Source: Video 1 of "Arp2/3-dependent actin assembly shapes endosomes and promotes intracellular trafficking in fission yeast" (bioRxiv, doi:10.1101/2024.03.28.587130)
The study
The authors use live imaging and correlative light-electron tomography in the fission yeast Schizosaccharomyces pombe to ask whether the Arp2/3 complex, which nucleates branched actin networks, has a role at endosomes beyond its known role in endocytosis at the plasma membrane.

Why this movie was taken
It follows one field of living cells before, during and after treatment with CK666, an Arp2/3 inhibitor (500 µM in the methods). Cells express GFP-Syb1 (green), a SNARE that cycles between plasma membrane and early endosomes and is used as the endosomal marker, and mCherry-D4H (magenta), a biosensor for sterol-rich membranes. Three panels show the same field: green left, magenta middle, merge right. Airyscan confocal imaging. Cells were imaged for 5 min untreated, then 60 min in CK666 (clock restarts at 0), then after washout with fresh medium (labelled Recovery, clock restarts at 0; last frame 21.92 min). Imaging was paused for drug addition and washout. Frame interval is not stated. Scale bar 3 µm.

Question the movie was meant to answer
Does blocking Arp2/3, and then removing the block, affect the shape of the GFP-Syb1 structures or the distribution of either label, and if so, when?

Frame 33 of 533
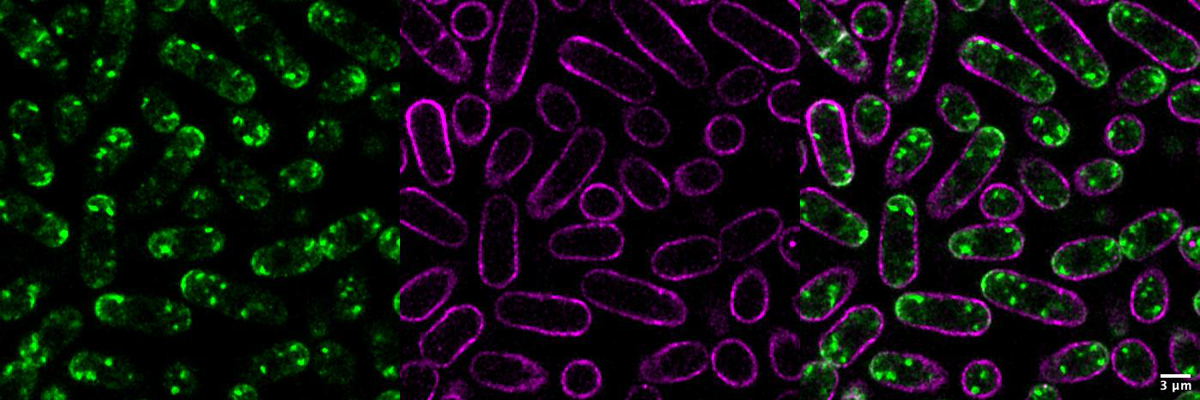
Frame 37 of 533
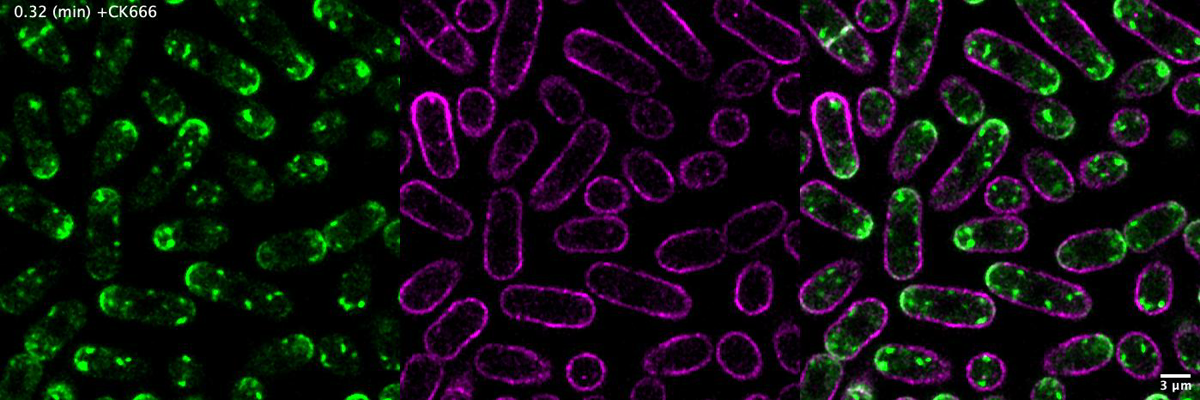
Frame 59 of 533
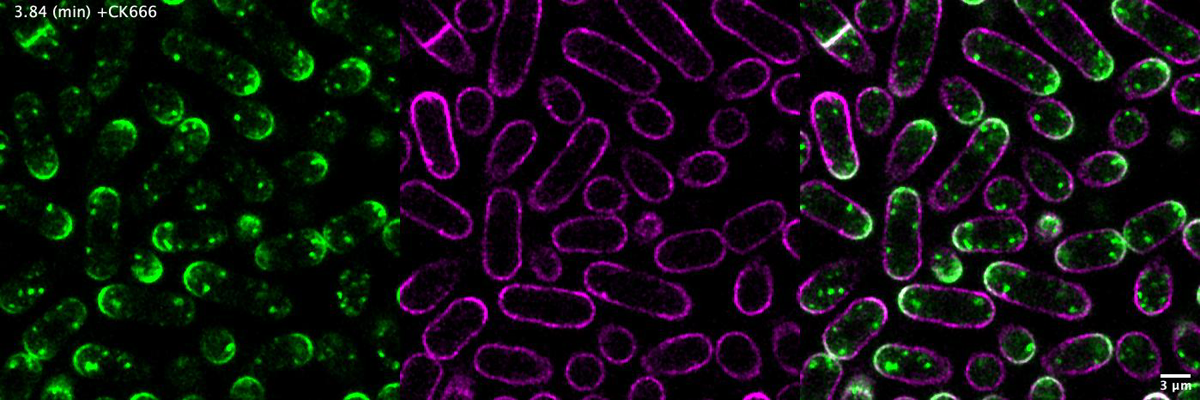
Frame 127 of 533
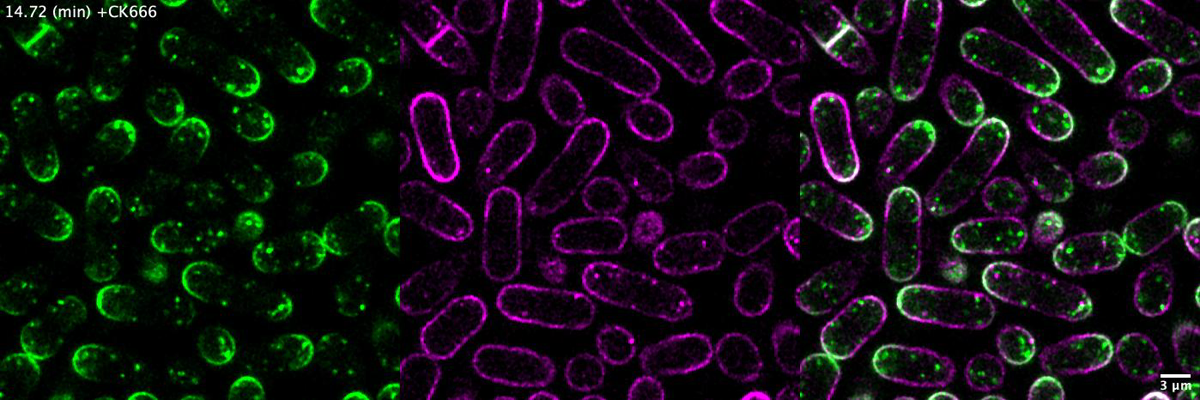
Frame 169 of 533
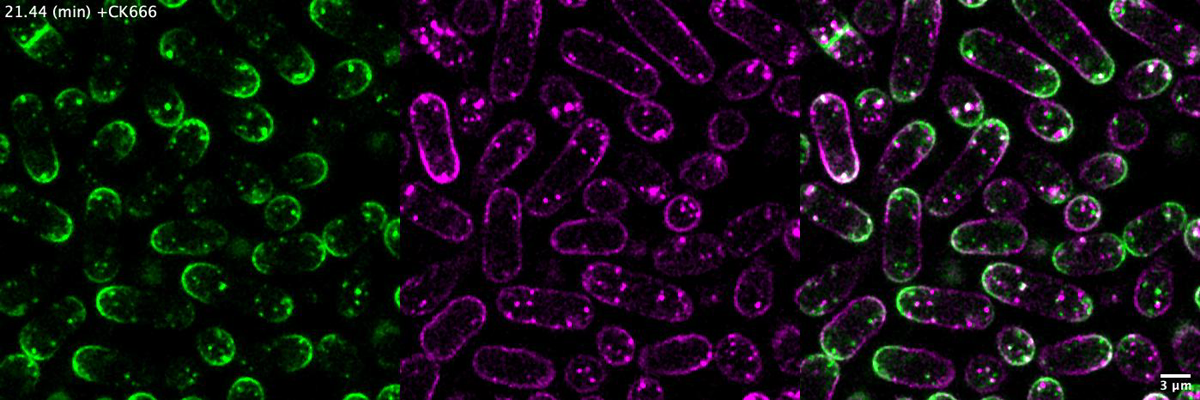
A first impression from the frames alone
Syb1 endosomes become small and round within minutes of CK666, before sterol reaches them. Seen: rods and bars inside cells at baseline and at 0.3-1.8 min give way to small round dots from about 4 min. By my earlier measurements the elongated share fell from about a third to about a sixth, while D4H was still almost entirely on the plasma membrane. The rounding coincides with Syb1 cap growth and precedes widespread internal D4H by ten minutes or more, so sterol loading cannot be its cause. Inference: branched actin may act on endosomes to stretch, tubulate or divide them, or endosomes may shrink because endocytosis no longer supplies membrane. Background knowledge assigns fission yeast Arp2/3 mainly to plasma-membrane endocytosis, so a direct endosomal role would be new.

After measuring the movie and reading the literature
Endosomes shrink and round soon after Arp2/3 block
Within about two to five minutes of adding the Arp2/3 inhibitor CK666, rod-like endosomes in fission yeast become short dots (28 of 28 measured cells), about ten minutes before sterol clearly reaches them, which is what the source paper itself reports.

What is missing comes first. There is one CK666 field and no solvent, inactive-analogue or endocytosis-mutant movie, so the shape change can be seen here but its cause cannot be tested.

Fission yeast endosomes marked by GFP-Syb1 are rods, bars and clusters in untreated cells. The same bars appear in the paper's two untreated movies and persist over consecutive frames in Video 3.

After CK666 they give way to dots. In 28 of 28 testable cells both the elongated share and the median spot area were lower at 6-10 min than at baseline, whereas the first and second halves of baseline differed at chance, 14 of 28. Pooled, the elongated share was 0.39 before drug, 0.36 at 0-2 min, 0.27 at 2-4 min, 0.18 at 6-10 min and 0.33 late in washout. The fall survives filters for brightness, saturation and distance from the membrane and matching for area.

Sterol arrives later. D4H at Syb1 spots shows a sustained excess over a shifted control only from 14-16 min. In 7 of 28 cells it was modestly above the cell median at 6-10 min, but the 21 with little also rounded. Sterol loading is therefore an unlikely trigger.

Some measurements complicate 'rounding'. Spot shrinkage alone predicts a fall to 0.27, about half of what is seen. Objects that stay large remain often elongated, and the elongated share rises to 0.27 late in CK666. The paper's 10 min tomograms show shorter but still thin tubules, with ellipsoids at 60 min. So part of the early dot shape is probably 'too short to resolve' (inference).

The mechanism is open. Bright Syb1 cap area is already raised at 0.16 min, ahead of the shape change, so loss of endocytic supply is a live rival to direct actin action. Actin and Arc5 foci touch endosomes in examples from untreated cells, and the authors concede that some may be incoming endocytic vesicles. The earlier paper tested endocytosis mutants for sterol only.

The finding is not new. The Video 1 legend, the Results, Figs 1, 2 and S1 and the conclusion state it, its precedence over sterol and the proposed endosomal role. What remains is a finer onset time and the share due to shrinkage. Interest is low.

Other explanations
1. Lost endocytic supply of membrane and Syb1, about 0.4 as main cause and compatible with the direct one. For: cap area is raised by 0.16 min and keeps rising to about 4 min, just ahead of the shape change. Against: no direct test; I found no Syb1 shape data in an endocytosis mutant. PMC7265315 tested such mutants for D4H only.
2. Resolution artefact: short tubules look round in light. Part of the effect: area alone predicts about half the fall, and 10 min tomograms still show thin tubules. Not all: observed 0.18 against predicted 0.27.
3. Sterol loading as trigger, about 0.05. Against: timing, 21 of 28 cells rounding with little D4H on spots, ltc1-delta. For: 7 of 28 cells had some early D4H excess over the cell median.
4. Cap bleed-through, saturation, bleaching or focus, about 0.03: the effect survives the filters and partly reverses.
5. Off-target CK666, solvent or mixing, about 0.1: no shape control found in what I read.

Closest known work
10.1101/2024.03.28.587130 (source, opened): same movie, finding and interpretation; nearest. What is left as new is only the 2-4 min onset and the share due to shrinkage. PMC7265315 (opened at passages): same lab, CK-666 moves D4H to Syb1 endosomes independently of endocytosis, Syb1 partly trapped at the membrane; early Syb1 rounding not reported in the passages read. PMC3380866 (opened at passages): mammalian cells, actin depolymerisation enlarges endosomes and Arp2/3 loss coalesces WASH domains; also branched actin and endosome form, but size changes oppositely. PMC9274145 (not opened, abstract only): Arp2/3 and coronin 1C at endosome bud fission in animal cells.

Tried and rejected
My first draft said the early change was mainly shrinkage; an area-only prediction covers about half, so this was narrowed. A first segmentation over all 533 frames returned nothing and was replaced. Counting bright D4H peaks over the whole image counted the plasma membrane and was replaced by D4H at Syb1 spots with a shifted control. Masks erode in late CK666 as D4H leaves the membrane, so shapes after 20 min are less reliable. Tracking single endosomes was not attempted: frames are 9.6 s apart and shapes change within about a second.

